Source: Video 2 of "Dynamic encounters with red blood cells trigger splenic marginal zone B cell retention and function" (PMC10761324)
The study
The authors use intravital two-photon microscopy of the mouse spleen, with genetics and cell assays, to ask how marginal zone (MZ) B cells sense their exposure to blood.

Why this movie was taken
It is part of the basic description of MZ B cells in living spleen. Cd19−/− mice, which lack their own MZ B cells, were reconstituted with GFP+ B cells (green). Blue: CTV-labelled naive B cells, transferred 1 or 2 days earlier to help locate follicles. Red: PKH26-labelled red blood cells, injected 3 h earlier; only about 2% of red cells are labelled. Stated for Video 2: 21 µm thick z stack, 36 min, replayed with an enlarged view, scale bar 40 µm, blue arrowheads added by the authors. Stacks were taken every 20–35 s. The file opens with a title card. Unsure: its last frame is a tilted volume with no clock or scale bar, which could instead fit Video 1, a 141 µm thick z-projection view.

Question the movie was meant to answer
Where are labelled red blood cells relative to the GFP+ B cells, and how do the two behave when near each other?

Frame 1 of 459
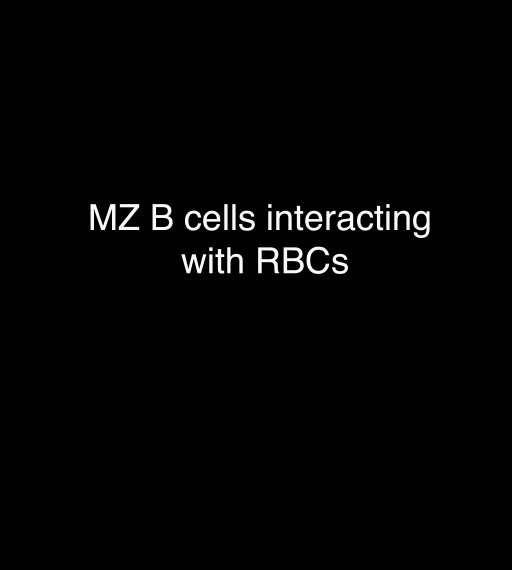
The marginal zone of the mouse spleen is a shell around the white pulp where arterial blood leaves its vessels and percolates among resident cells before draining through the red pulp. From other work, marginal zone (MZ) B cells hold their place there through the integrins LFA-1 and α4β1, which bind ICAM-1 and VCAM-1. They also shuttle between this blood-washed zone, favoured by S1P receptor signalling, and the follicle, favoured by CXCR5 and CXCL13. This lets them capture blood-borne antigen and carry it to follicular dendritic cells.

Here, the host's missing MZ B cells are replaced by GFP+ B cells, CTV-labelled naive B cells mark the follicles, and PKH26-labelled red cells report where blood travels. GFP marks B-cell origin rather than MZ identity, so position and behaviour have to support that identity. With only about 2% of red cells labelled, each can be followed singly, but most contacts with blood will go unseen. The movie probes whether GFP+ cells lie in the path of red cells, and whether red cells brush past, stall or drag on them.

This frame is only a title card announcing MZ B cells interacting with RBCs, so no cells are visible and the tissue's starting state cannot yet be judged.

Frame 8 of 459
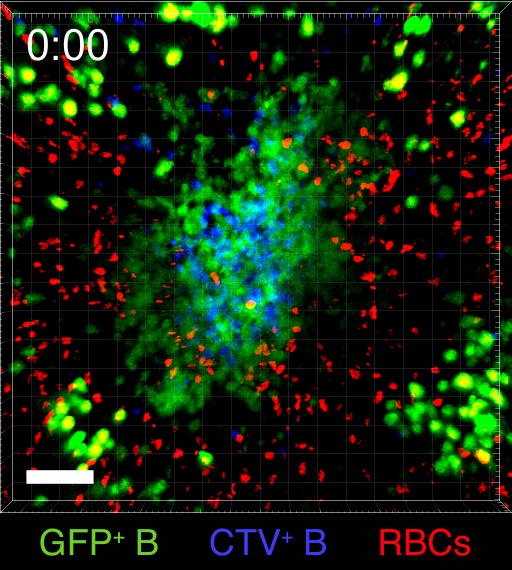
The spleen shows its basic layout at clock 0:00: a follicle whose core holds CTV-labelled naive B cells mixed with GFP+ B cells, surrounded by an uneven GFP+ rim, mostly 15–40 µm wide, with few CTV+ cells. That rim is where MZ B cells would be expected, though GFP also marks follicular B cells, so position alone does not settle identity.

The labelled red cells are mostly outside the CTV+ core, spread through what is probably red pulp, and mingle with the rim along parts of its edge. This fits blood percolating through the marginal zone. The few red cells over the core may be in a small vessel or at another depth in the 21 µm stack.

Much brighter, rounder GFP+ cells cluster away from the follicle; the authors' caption to a companion volume calls such cells most likely plasma cells. Their yellowish centres could be signal bleed-through rather than red cell contact. One time point cannot show whether any cell is flowing, stalled or crawling.

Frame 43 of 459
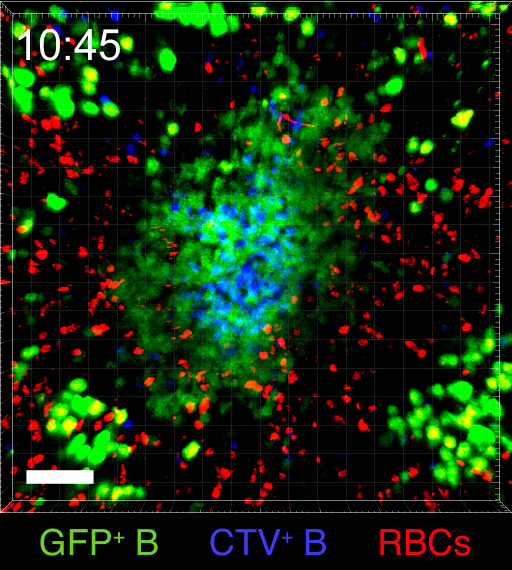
Most red cells are passing through while the GFP+ population stays put, as expected for B cells retained in a blood-washed zone. By 10:45 the follicle still has its CTV+ core and GFP+ rim, but the labelled red cells around and within the rim have largely rearranged, mostly from one 18 s stack to the next.

A minority linger, mainly outside the follicle. One red-labelled spot stays within a few µm from 0:00 to about 7:40; it could be a red cell caught in the red pulp meshwork or label inside a phagocyte. At the rim's upper tip, red cells arrive at about 9:31 and two are still beside the GFP+ margin at 10:45, much longer than most passing cells stay, so they may be held there.

Streaked red signals beside and over the follicle's edge, clear at 10:45, suggest some cells move fast enough to smear during scanning, perhaps in small vessels.

Many bright GFP+ cells outside the follicle barely move, consistent with sessile plasma cells, though unproven. Their yellow centres come and go and in most cells follow the cell's own GFP brightness, so bleed-through is likelier than red cell contact. Individual rim cells are too crowded here to tell crawling from shifts in depth.

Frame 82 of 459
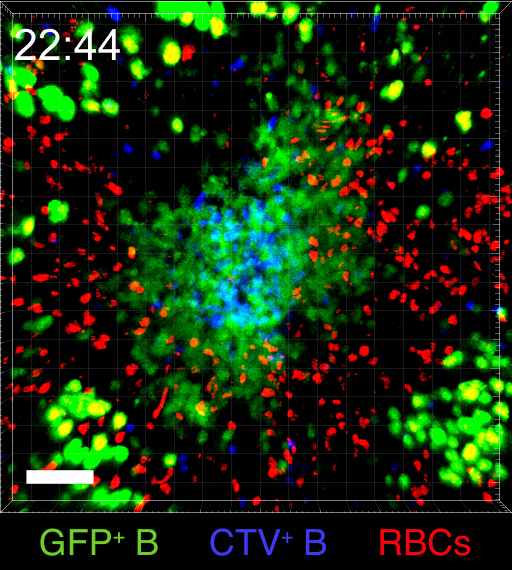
A red cell appears to travel with the marginal zone's GFP+ margin rather than with the blood. From 10:45 to about 17:12 it stays at the rim's upper tip in each stack while the GFP+ edge extends outward beneath it. It moves roughly 20 µm at about 3–4 µm per minute, a crawling pace, while bright cells nearby keep their places, so general drift does not explain it. It is probably attached to a GFP+ cell, though the flattened stack cannot prove contact.

Elsewhere blood keeps replacing the red cells. By 22:44 the CTV+ core is still wrapped in GFP+ cells, yet the red cells over the rim form a new set, somewhat denser along the upper flank. A few stay: one below the lower rim remains within about 10 µm from 15:22 onward as GFP+ cells shift around it.

Short parallel dashes in the upper rim and a streak about 20 µm long beside its lower lobe suggest faster cells caught during one stack; squeezing through a narrow channel could also stretch one.

The rim's lower edge splits into lobes and refills within minutes, by crawling, depth shifts or both. One bright GFP+ cell below the rim creeps about 15 µm and ends smaller and rounder while neighbouring clusters stay put, so not all bright cells are sessile.

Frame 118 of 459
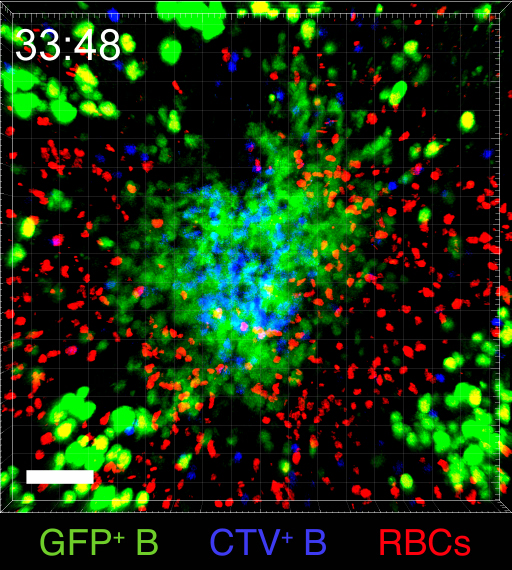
Blood appears to follow fixed routes past the follicle at different speeds, and some red cells stop beside GFP+ cells. Red-cell streaks recur at nearly the same spots in the upper rim and beside the CTV+ core over several minutes, which favours fast cells in small vessels; red cells moving at very high speed within splenic vessels have been imaged before [PMC7237890]. Elsewhere the labelled red cells stay compact, as expected of slower percolation.

Just beyond the flank, one red cell lies against dim GFP+ cells from 28:16 to 32:34, shifting only a few µm while the red cells around it are replaced. That is a good candidate for a B cell holding a red cell, though a narrow space could also trap it. Other spots, including one out in the red pulp from 25:48, also stay put, some with no GFP+ cell touching them at first, so B cells need not cause every stall.

Red cells over the lower GFP+ rim come in surges, with peaks near 30:44 and 33:48. Local flow may vary, though depth shifts could contribute. The rim still encloses the core, so its B cells are not swept away as a population.

Beside the lower rim, a bright GFP+ cell pulls away from its cluster by 26:44 and moves about 15 µm in all while its neighbours stay, so at least some bright cells probably crawl.

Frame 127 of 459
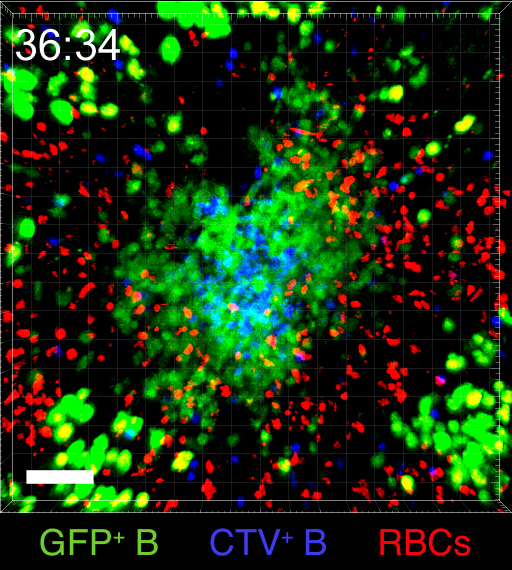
Most red cells keep moving past a B-cell population that holds its place, but a substantial minority linger. In the rim, only about a quarter of the red-cell area is still occupied one 18 s stack later, against roughly an eighth expected by chance, so most red cells stay only seconds. Persistence is greater outside the follicle: over the recording, about 30% of red spots there are held for almost a minute or longer, compared with about 14% in the rim. Nearby GFP+ cells, including an isolated bright cell and the clusters, keep their places, which supports retention, though adhesion is not tested here.

One held red cell sits close to a dim GFP+ cell in the red pulp. As that cell elongates and slides past, between 35:20 and 36:15, the red cell briefly stretches and shifts about 5 µm, so the two may touch or tug. Another red spot stays beside a CTV+ cell near a bright cluster from about 34:44; it could be a stalled red cell or label taken up by a phagocyte.

Red cells now cover almost twice the area they did at the start, in both rim and red pulp. Every marker has brightened too, so clearer imaging or a change of depth may explain part of this.

The rim and core both change outline within 20 s, faster than lymphocytes usually crawl, so depth shifts probably contribute to the changing lobes.

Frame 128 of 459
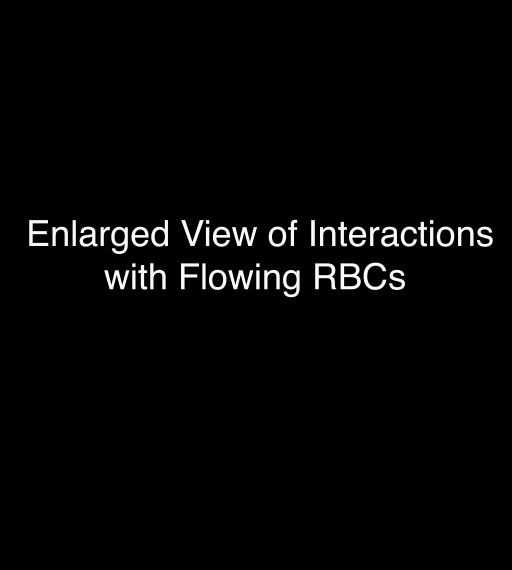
No cells are visible here: this card introduces an enlarged view of interactions with flowing red cells, so it says nothing new about the tissue. "Flowing" is the authors' description, and it agrees with the rapid replacement of most labelled red cells already seen around the rim.

The whole-follicle view showed blood passing a retained B-cell population, with a minority of red cells lingering, some beside GFP+ cells. At closer range, the useful evidence would be whether a GFP+ cell holds its place, deforms or shifts as a red cell passes, and whether that red cell slows or is carried along. Drag from passing blood, or on a red cell held by a B cell, could give adherent B cells a mechanical cue, but that is a guess at this stage. Because the enlarged view is a replay, it adds detail rather than independent evidence, and overlap within the 21 µm stack will still not prove contact.

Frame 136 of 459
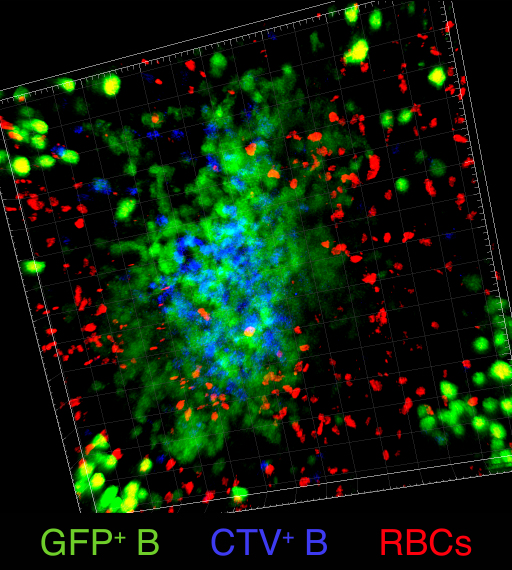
The spleen is shown again as it was at 0:00: the replay opens on the first stack of the recording, tilted and without its clock, so nothing new can be said about motion here.

From this angle, the labelled red cells ring the white pulp rather than filling it. They are numerous outside the follicle and reach into its GFP+ margin at the upper flank, one side and the lower end, while only a few overlie the CTV+ core. This supports blood reaching the marginal zone but largely bypassing the follicle. Exposure also looks uneven: along another flank, a faint GFP+ fringe contains few labelled red cells, with more just beyond it. Sparse labelling could exaggerate that gap, and the fringe may be deeper tissue.

Several red cells overlap GFP+ cells, including one over the core that also overlaps CTV signal, but projection could stack separate cells, so contact and drag remain unproven.

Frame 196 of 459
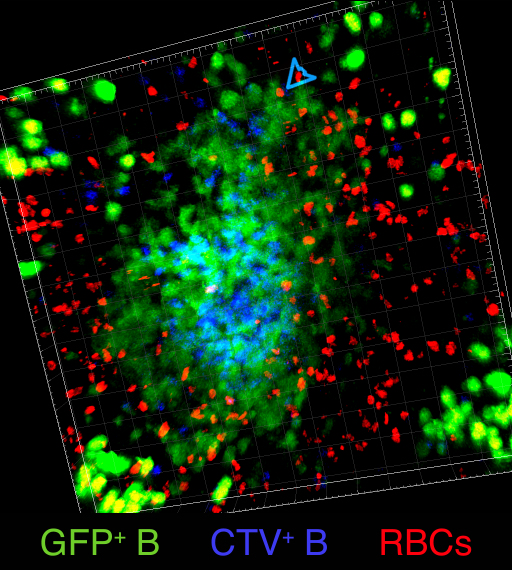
Blood exposure of the marginal zone varies from moment to moment as most red cells percolate past B cells that stay in place, but some red cells now stop at the rim. The replay repeats the clocked stacks, so this interval runs from 0:00 to 11:03. Labelled red cells thin along the upper flank, then crowd into a band from the red pulp to the GFP+ rim and partly disperse, while a neighbouring pair of GFP+ cells keeps its position. The flank fringe that looked poorly exposed at the start later contains several labelled red cells, so that gap was at least partly momentary.

At the rim's upper tip, the authors' arrowhead settles on red cells that reach the GFP+ margin at about 9:31. Two are still there at 11:03. The one at the arrowhead's tip has crept about 12 µm along the margin, staying among GFP+ cells in every stack, far slower than the red cells that are replaced between stacks. It may be held by a GFP+ cell; the authors use similar arrowheads in companion movies for contacts between MZ B cells and red cells. A narrow space between cells could also slow it, and no GFP+ cell is clearly pulled or deformed.

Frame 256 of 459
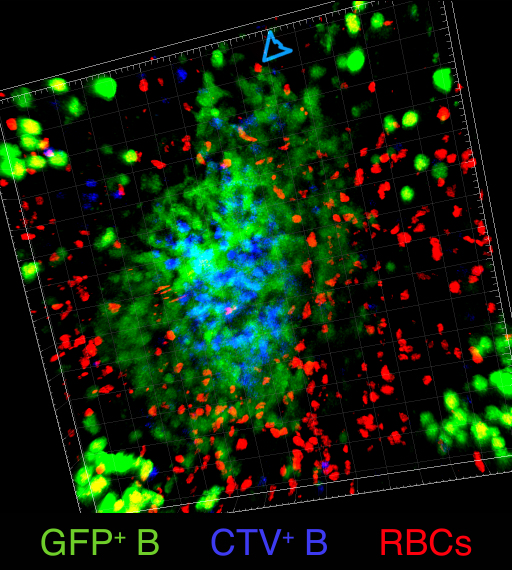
A red cell stays at the edge of the marginal zone and moves outward with it, from 11:03 to 14:45. The cell at the arrowhead's tip is present in every stack. It barely moves until about 12:36, then travels about 15 µm outward at a crawling pace while the GFP+ margin extends to a point just beneath it. Bright cells nearby do not shift. The simplest reading is that a crawling GFP+ cell carries or follows it, although contact in depth is not shown. The second red cell settles deeper among the rim's GFP+ cells and remains there.

Most blood still percolates through and past the GFP+ rim. Labelled red cells briefly line up along the flank between the CTV+ core and the outer rim, then scatter. That is roughly where the marginal sinus lies in mouse spleen, though projection could mimic this.

Beyond the flank, red signal overlies a dim GFP+ cell and then clears, leaving the cell in place; one red cell may have paused, or several may have passed in turn. Another GFP+ cell comes and goes nearby, probably by changing depth.

A long, curved red streak crosses the upper follicle and is soon reduced to short pieces, suggesting transit through a narrow vessel. Parallel dashes beside the core still mark a fast route.

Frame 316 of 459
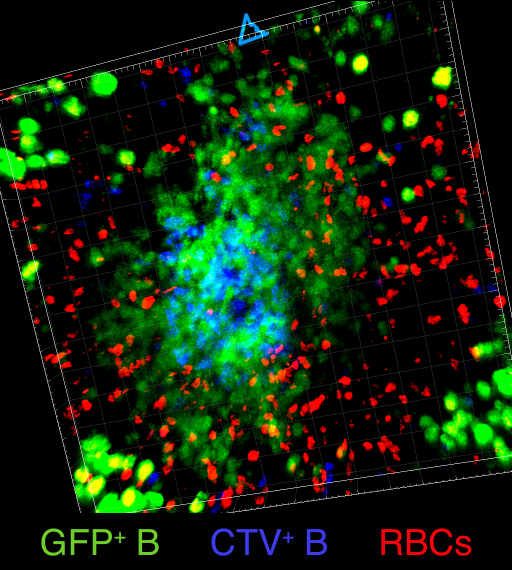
The long encounter at the rim's upper tip ends between 14:45 and 18:26. The red cell stays at the point of the GFP+ margin, almost still, until about 17:12. It then comes off the point and moves outward faster, at roughly 13 µm per minute, fading as the GFP+ margin draws back; the arrowhead follows it out. If it is one cell throughout, as its unbroken path suggests, it stayed with this edge for nearly 8 minutes and was then released. Contact with a GFP+ cell is likely, but whether the red cell pulled on it cannot be seen.

Nearby, red signal overlies a GFP+ cell in every stack from 15:58 to 18:07 and is gone at 18:26, leaving the cell in place, so a red cell may have paused there for about two minutes.

Around these, blood keeps passing in changing bursts. Beyond the flank, a dim GFP+ cell stays put as red cells gather and clear beside it, and by the end a row of them lies close by, which fits brief passages. Red cells repeatedly line up within the flank rim and then scatter, as expected of a recurring channel such as the marginal sinus. Long parallel streaks in the upper follicle shorten and then fade, so flow in that fast route, or its position within the stack, varies.

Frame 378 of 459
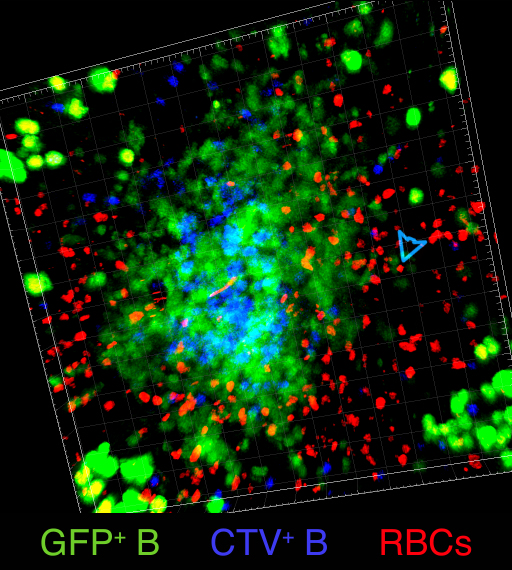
The marginal zone receives red cells in brief surges from 18:26 to 28:53, while a few red cells stay for many minutes. Labelled red cells that line the flank rim thin out, then several bunch in its upper part and disperse again, perhaps delayed in a narrow passage among GFP+ cells.

The arrowhead marks two different events. From 23:58 to 24:35 it points along the flank, where a red cell seems to skirt dim GFP+ cells, advancing about 9–14 µm per 18 s stack if it is the same cell: a brief pass. From 27:58 it sits farther out, where by 28:16 a red cell has come to rest against dim GFP+ cells; it is still there at 28:53.

Below the lower rim, a single red cell that was already waiting remains until about 26:44, some 11 minutes in all. GFP+ cells come up beside it late, so it was not held by them from the start; it may be lodged in the meshwork or inside a phagocyte. Long stalls and B-cell contacts are therefore not the same thing.

Red streaks persist in the upper follicle, then shrink to short dashes. Another recurs at nearly the same place over the CTV+ core, probably fast flow in a small vessel rather than percolation.

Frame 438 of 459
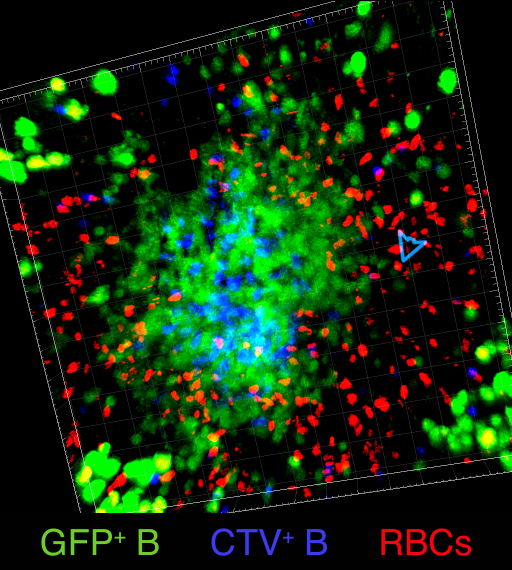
One red cell stays against dim GFP+ cells beyond the flank while blood surges around it, from 28:53 to 32:34. It lies at the fixed arrowhead's tip in each stack and shifts only about 5 µm, having arrived by 28:16, so the encounter has lasted about 4 minutes. The labelled red cells around it form changing clusters. The GFP+ cells alter shape and draw apart but remain next to it. This fits tethering of a red cell to a retained B cell better than a chain of brief passages, although trapping in a narrow space would look similar, and no drag can be measured.

Farther out, an isolated bright GFP+ cell and a dim GFP+ cell also hold their places as red signal comes and goes, which there fits brief passages.

A CTV+ cell beyond the flank is just as stationary and gains overlapping red signal near the end. Holding position among passing blood is therefore not unique to GFP+ cells and cannot by itself identify MZ B cells, though this cell could be a phagocyte carrying CTV label.

Long streaks return in the upper follicle, then shorten, again fitting an intermittently sampled fast vessel. In the lower CTV+ core, a few red spots persist and shift slowly, perhaps slowed red cells or engulfed label.

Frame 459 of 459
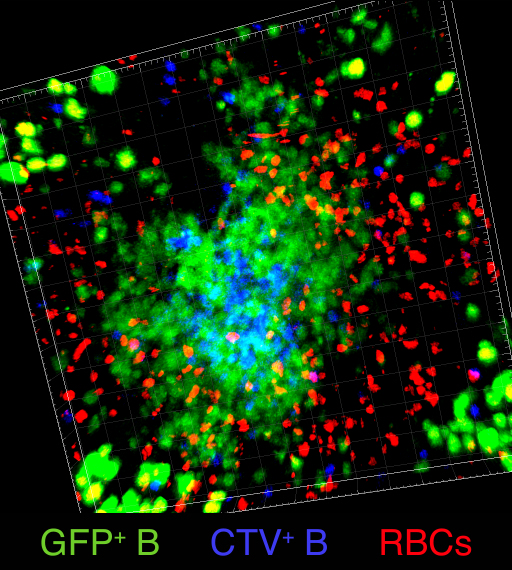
The encounter beyond the flank ends while the B cells remain: between 32:34 and 33:11 the red cell leaves the place it had kept for about 4 minutes, and the dim GFP+ cells stay. That resembles release, though a lodged cell freed by flow would look the same.

Otherwise the marginal zone ends the replay, at 36:34, much as it began, with red cells passing in surges through and beyond a GFP+ rim that persists. Labelled red cells thin in the flank red pulp, then crowd the upper flank rim by the end, while the isolated bright GFP+ cell and the dim one farther out keep their places. The stationary CTV+ cell beyond the flank loses its red overlap, favouring a passing red cell over engulfed label, at least there. Streaks in the upper follicle lengthen, shorten and recur, again fitting a fast vessel.

The yellow centres of bright GFP+ cells flicker independently of one another, so they do not report a shared burst of red cells and are probably bleed-through from very bright GFP.

The movie supports blood exposure of retained B cells, with mostly brief passages and a minority of encounters lasting minutes. It does not prove MZ identity, adhesion or drag; pulling by blood or by a held red cell remains a plausible, untested cue here.

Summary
In the mouse spleen, blood released at the white pulp edge percolates through the marginal zone, where resident B cells can sample it. In other work, integrin adhesion holds marginal zone (MZ) B cells there or guides their migration against flow [PMC5741619]. From 0:00 to 36:34, a GFP+ rim persisted around the CTV+ follicle core while most labelled red cells were replaced within one 18 s stack. A minority lingered: about 30% of red spots outside the follicle and 14% in the rim were held for almost a minute or longer, and a few for 10 minutes. From 9:31 to about 17:12 a red cell stayed at the rim's upper tip and moved outward with the GFP+ margin at roughly 4 µm per minute, then came away. From 28:16 to 32:34 another rested against dim GFP+ cells beyond the flank, then left. Recurring streaks in the upper rim and beside the core suggest faster flow in small vessels. Red-cell cover nearly doubled over the recording, but every marker brightened, so this may partly be optical. The tilted replay (frames 136–459) repeats the same stacks from 0:00 and is not independent evidence.

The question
The movie answers this largely. Labelled red cells overlap the GFP+ rim about as densely as the surrounding red pulp and are several-fold sparser over the CTV+ core (frames 8–127). Most pass while the GFP+ population stays (frames 118–127). The authors' arrowheads pick out three kinds of encounter: a red cell travelling with the rim's edge for nearly 8 minutes (frames 171–316), a brief pass along the flank (frames 338–348), and a rest of about 4 minutes beside retained GFP+ cells (frames 368–438). Close association lasting minutes therefore occurs, but is the minority. The flattened 21 µm stack cannot prove contact, some red cells stall with no GFP+ cell beside them, no pulling on a B cell was measured, and GFP alone cannot establish MZ identity.

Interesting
1. Blood may take both fast and slow routes past one follicle. Streaks recur at similar sites while most red cells elsewhere stay compact. I am moderately confident; squeezed cells could also look elongated. Fast line scans with a plasma dye and endothelial label would measure speed and show vessel walls.

2. Some B cells may hold red cells for minutes, so that flow pulling on the red cell tugs the B cell. The slow ride at the rim's tip is moderately secure; the force is a guess. Near 36:00 a held red cell stretched and shifted about 5 µm as a GFP+ cell slid past. Thin, fast volumes with a B-cell calcium or tension reporter, and B cells lacking a candidate adhesion receptor, would test this.

3. The very bright GFP+ cells outside the follicle are most likely plasma cells, according to the authors' caption to a companion volume. They are mostly sessile but sometimes motile: one crept about 15 µm by 22:44, and another left its cluster by 26:44. The movement is moderately secure. A Blimp-1 reporter or CD138 staining, with three-dimensional tracking, would test identity and motion.

